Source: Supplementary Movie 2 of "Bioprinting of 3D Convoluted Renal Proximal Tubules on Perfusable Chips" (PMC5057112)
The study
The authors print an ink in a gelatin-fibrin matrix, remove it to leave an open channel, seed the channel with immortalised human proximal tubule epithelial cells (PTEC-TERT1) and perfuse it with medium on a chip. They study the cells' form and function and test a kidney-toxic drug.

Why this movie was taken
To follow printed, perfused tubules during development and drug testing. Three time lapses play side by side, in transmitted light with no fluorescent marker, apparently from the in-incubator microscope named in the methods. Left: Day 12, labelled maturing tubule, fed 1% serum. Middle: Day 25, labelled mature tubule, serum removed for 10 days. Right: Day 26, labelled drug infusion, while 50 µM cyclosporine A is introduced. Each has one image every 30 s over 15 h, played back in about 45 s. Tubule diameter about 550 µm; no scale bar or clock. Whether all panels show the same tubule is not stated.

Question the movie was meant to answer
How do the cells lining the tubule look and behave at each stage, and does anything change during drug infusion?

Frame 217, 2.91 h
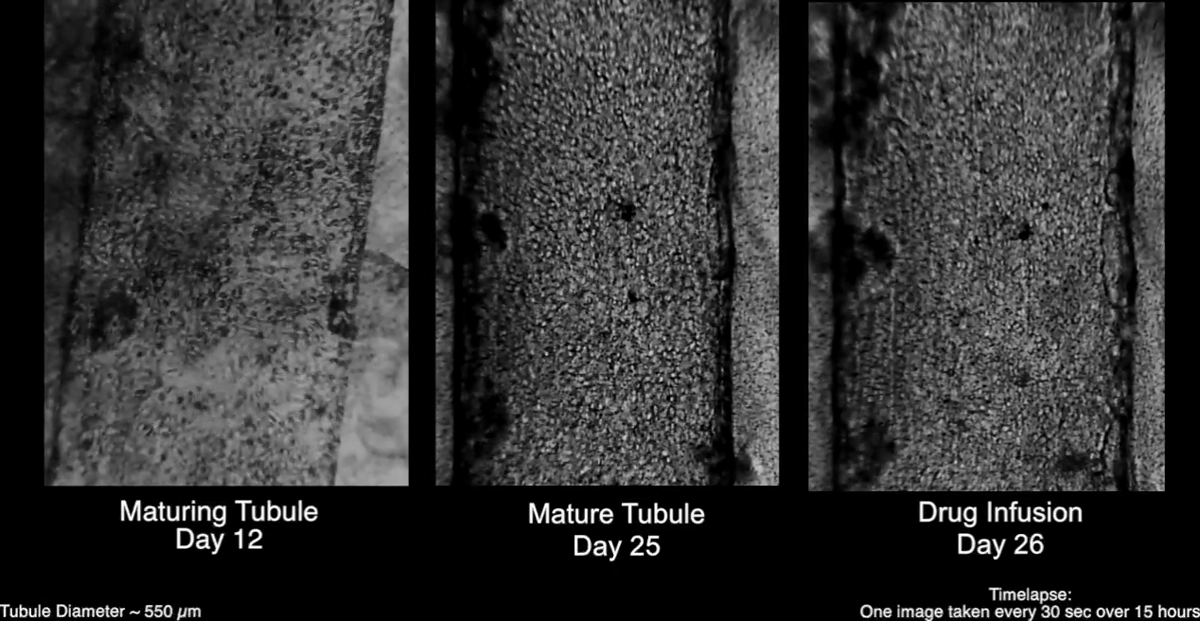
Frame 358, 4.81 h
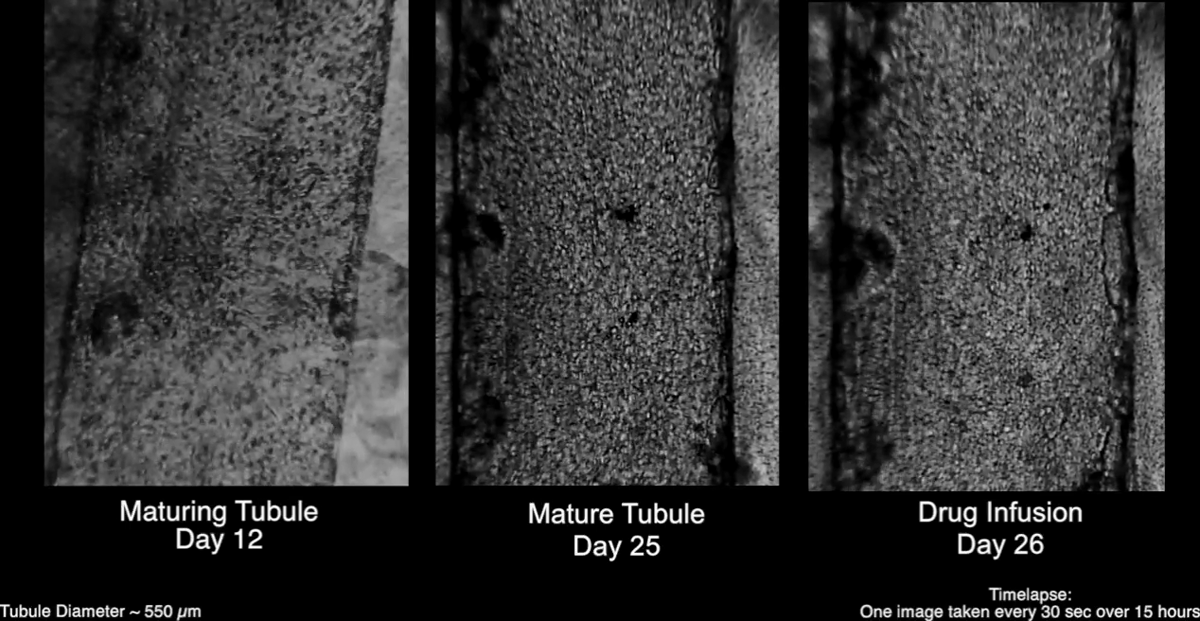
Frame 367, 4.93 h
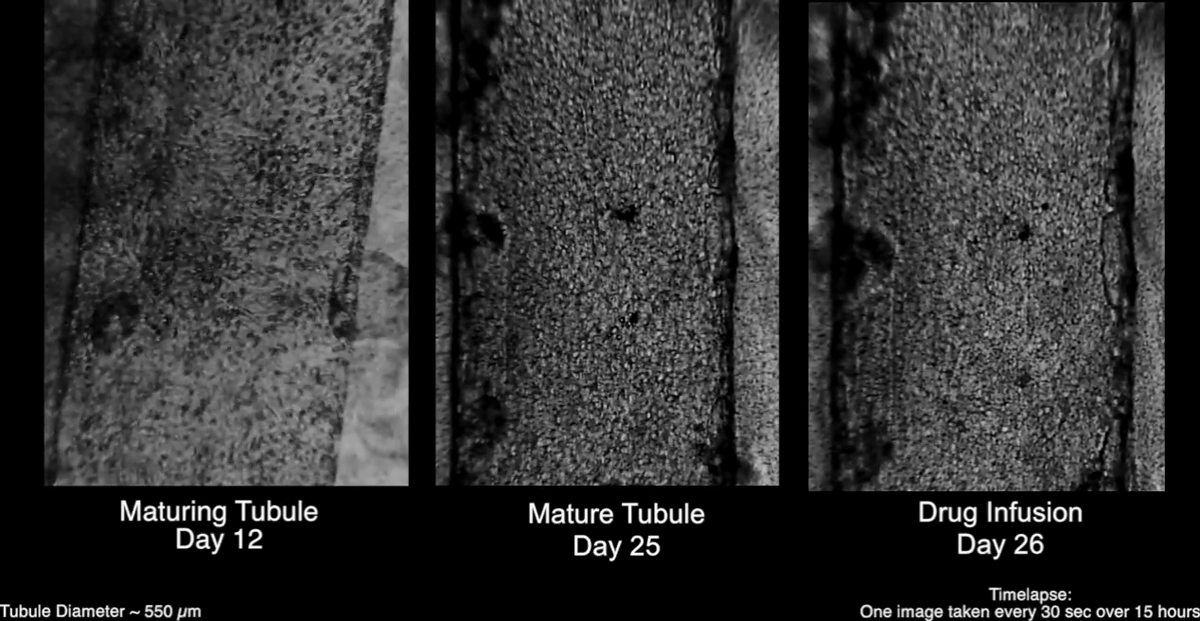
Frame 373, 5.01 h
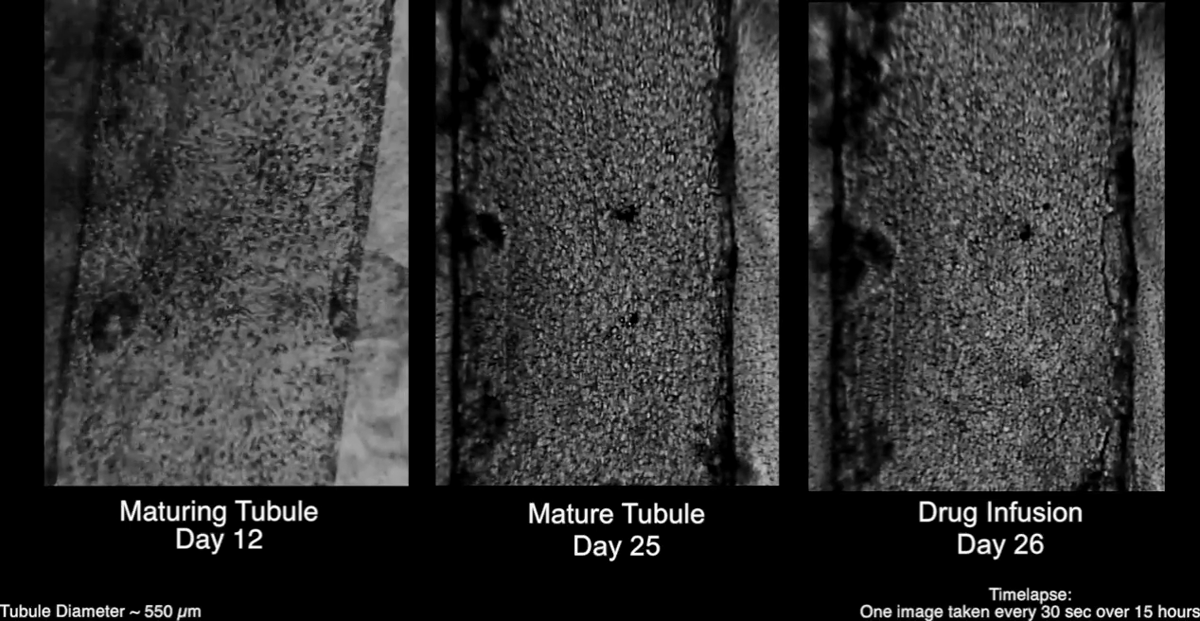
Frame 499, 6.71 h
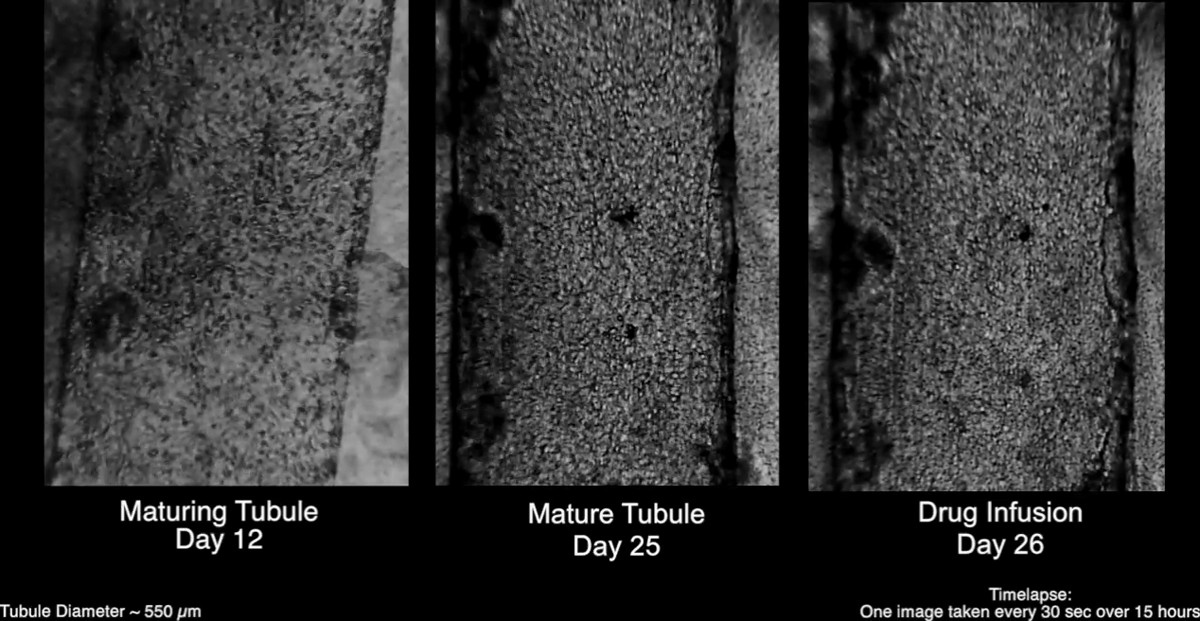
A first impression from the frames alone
The drug-infused tubule lining jumps sideways and relaxes back about every 13 minutes. Seen: the notes record coordinated shifts of about 4 to 6 µm. The clump and its neighbour keep their spacing, the inner-lined wall moves about half as far, and the opposite wall hardly moves. Known: unequal displacement does not fit rigid stage drift, and lockstep movement within a minute or so does not fit crawling. Inference: a repeating pressure pulse may flex the soft gel. Less likely, fluid behind a partly lifted epithelium fills and releases, or focus cycles. The background mentions no pulsation, and day 25 lacks shifts this strong. Cells stretched every 13 minutes would be receiving an unplanned mechanical stimulus during the drug test.

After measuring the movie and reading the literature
Kidney tubule on chip jumps on two timers
In one time lapse of a printed kidney tubule given cyclosporine, the lining and nearby gel jump sideways in two independent rhythms, one way about every 13.5 minutes and the other way about every 17.5 minutes; the chip's plumbing flexing a soft gel is the likeliest cause, but this was not tested.

The cause could not be tested: the files hold no pressure, pump or focus record, no flow-off or cell-free control, and not the full 30 s sequence. What follows concerns one tubule in one recording.

The jumps themselves are real and more structured than first reported. On Day 26 the lining shifts sideways as a sheet, with almost no motion along the tubule. The spectrum holds two sharp lines, at 13.5 and 17.5 minutes. The trace is well described as two independent kick trains, about 7 µm rightward and 5 µm leftward, each followed by relaxation; this explains 89% of the detrended variance, and the same clocks fit both walls and the right-hand gel. The leftward clock holds at 17.5 minutes while the rightward one slows from 13.1 to 13.8. Coinciding kicks cancel, so jump height looks erratic. "Every 13 minutes" is half the pattern.

Displacement is largest mid-lining, about half at the right wall and gel beyond, and slightly reversed at the left wall; a synthetic rigid shift gives a nearly flat profile. The right edge moves outward on 47 of 47 large rightward steps and inward on 36 of 36 leftward ones. The left edge moves the opposite way on 96% and 86%, but by under 1 µm. Rigid stage slip does not give this. The right-wall blister does not fill (29 steps), and motion shared with gel excludes crawling.

The pattern is absent from Day 25, where the model explains 6%, and not seen on hazier Day 12. With one panel per condition it cannot be tied to cyclosporine; a changed perfusion set-up is as likely.

I favour pressure or volume kicks from the perfusion circuit flexing soft gel, at about 50%. The paper used a peristaltic closed loop at 1 µl/min. Several results pull the other way. The right gel moves without fading while the left gel hardly moves. The left flank brightens 8% with rightward steps. Day 25 shows uneven displacement without these clocks. Two unlocked clocks do not obviously fit one pump. A change in light path or tilt is therefore a strong rival, about 38%. Aliasing of a faster rhythm also remains open.

The passages read mention no pulsation, and the figures viewed are stills or other plots. The nearest opened paper imposes far larger, deliberate stretch on a lined gel channel (PMC8019357). What is left as new is an unplanned two-rhythm motion, about 0.6% in apparent width, with no demonstrated effect on cells: mainly a caution for chip users.

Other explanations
1. Optical, tilt, focus or light-path change, about 38%. For: left flank +8.1%, right gel -2.6% on rightward steps, reversing on leftward ones; sharpness falls with shift size, correlation -0.5. Against: rigid shift fails the tile test; edges move oppositely; mid-lining sharpness changes only 0.9-1.7% and falls on both step signs.
2. Incubator heating or gas cycles as driver, about 8%. For: two independent cycles, one drifting. Against: onset within 1-2 samples; not seen on day 25. Untested.
3. Fluid filling behind lifted epithelium, under 3%. In 29 rightward steps the blister's inner line moves +1.75 px and the outer wall +1.5 px (medians), so it does not widen.
4. Cell contraction or crawling, under 2%. Lining and gel move in step within a sample.
5. Tracking, compression or editing artefact, under 1%. No duplicate kept frames; visible in kymographs.

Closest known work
Nearest opened: PMC8019357: deliberate cyclic stretch of a 200 µm endothelial vessel in fibrin gel, up to 14% longitudinal and 63% circumferential strain. Same: a cell-lined channel in soft gel being stretched. Different: strain is intended, membrane-driven and far larger. Left as new: unplanned, two-clock, minutes-scale jumps of about 0.6% apparent width in one perfused epithelial tubule.
PMC10222968 (opened): peristaltic pump with deliberate 15 s pulses of about 1 mm H2O; no tissue motion in the passages read.
PMC8188354 (opened): renal tubes in collagen dilating over weeks; slow and genetic.
PMC10337267 (abstract only) and PMC8533031 (abstract only): related chip and pulsatile-flow model; not checked further.
No matching report in 7 searches of titles and abstracts, which would miss a remark in a methods section.

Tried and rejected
- Single oscillator: R2 0.23, against 0.56 for two fixed clocks (random period pairs reach 0.41 at the 95th percentile) and 0.89 for drifting kick trains.
- Rigid drift: fails tile gains against the synthetic control.
- Pocket filling: a gradient-centroid estimate gave the inner line -3 px; kymographs and template matching give +1.75 px, so that estimate was wrong. The outer right edge used the same estimator but agrees with template matching (+1.5 px); the left edge agrees in sign with phase correlation (-0.43 px).
- Day-25 recurrence: a spectral hint at 17.3 min is only about 3x background.
- Decay time changing with drug damage: scatter, no trend.
- Time reversal still reaches R2 0.73, so the fit alone does not prove direction.
- Full-rate reopening refused; aliasing at 30 s untested.

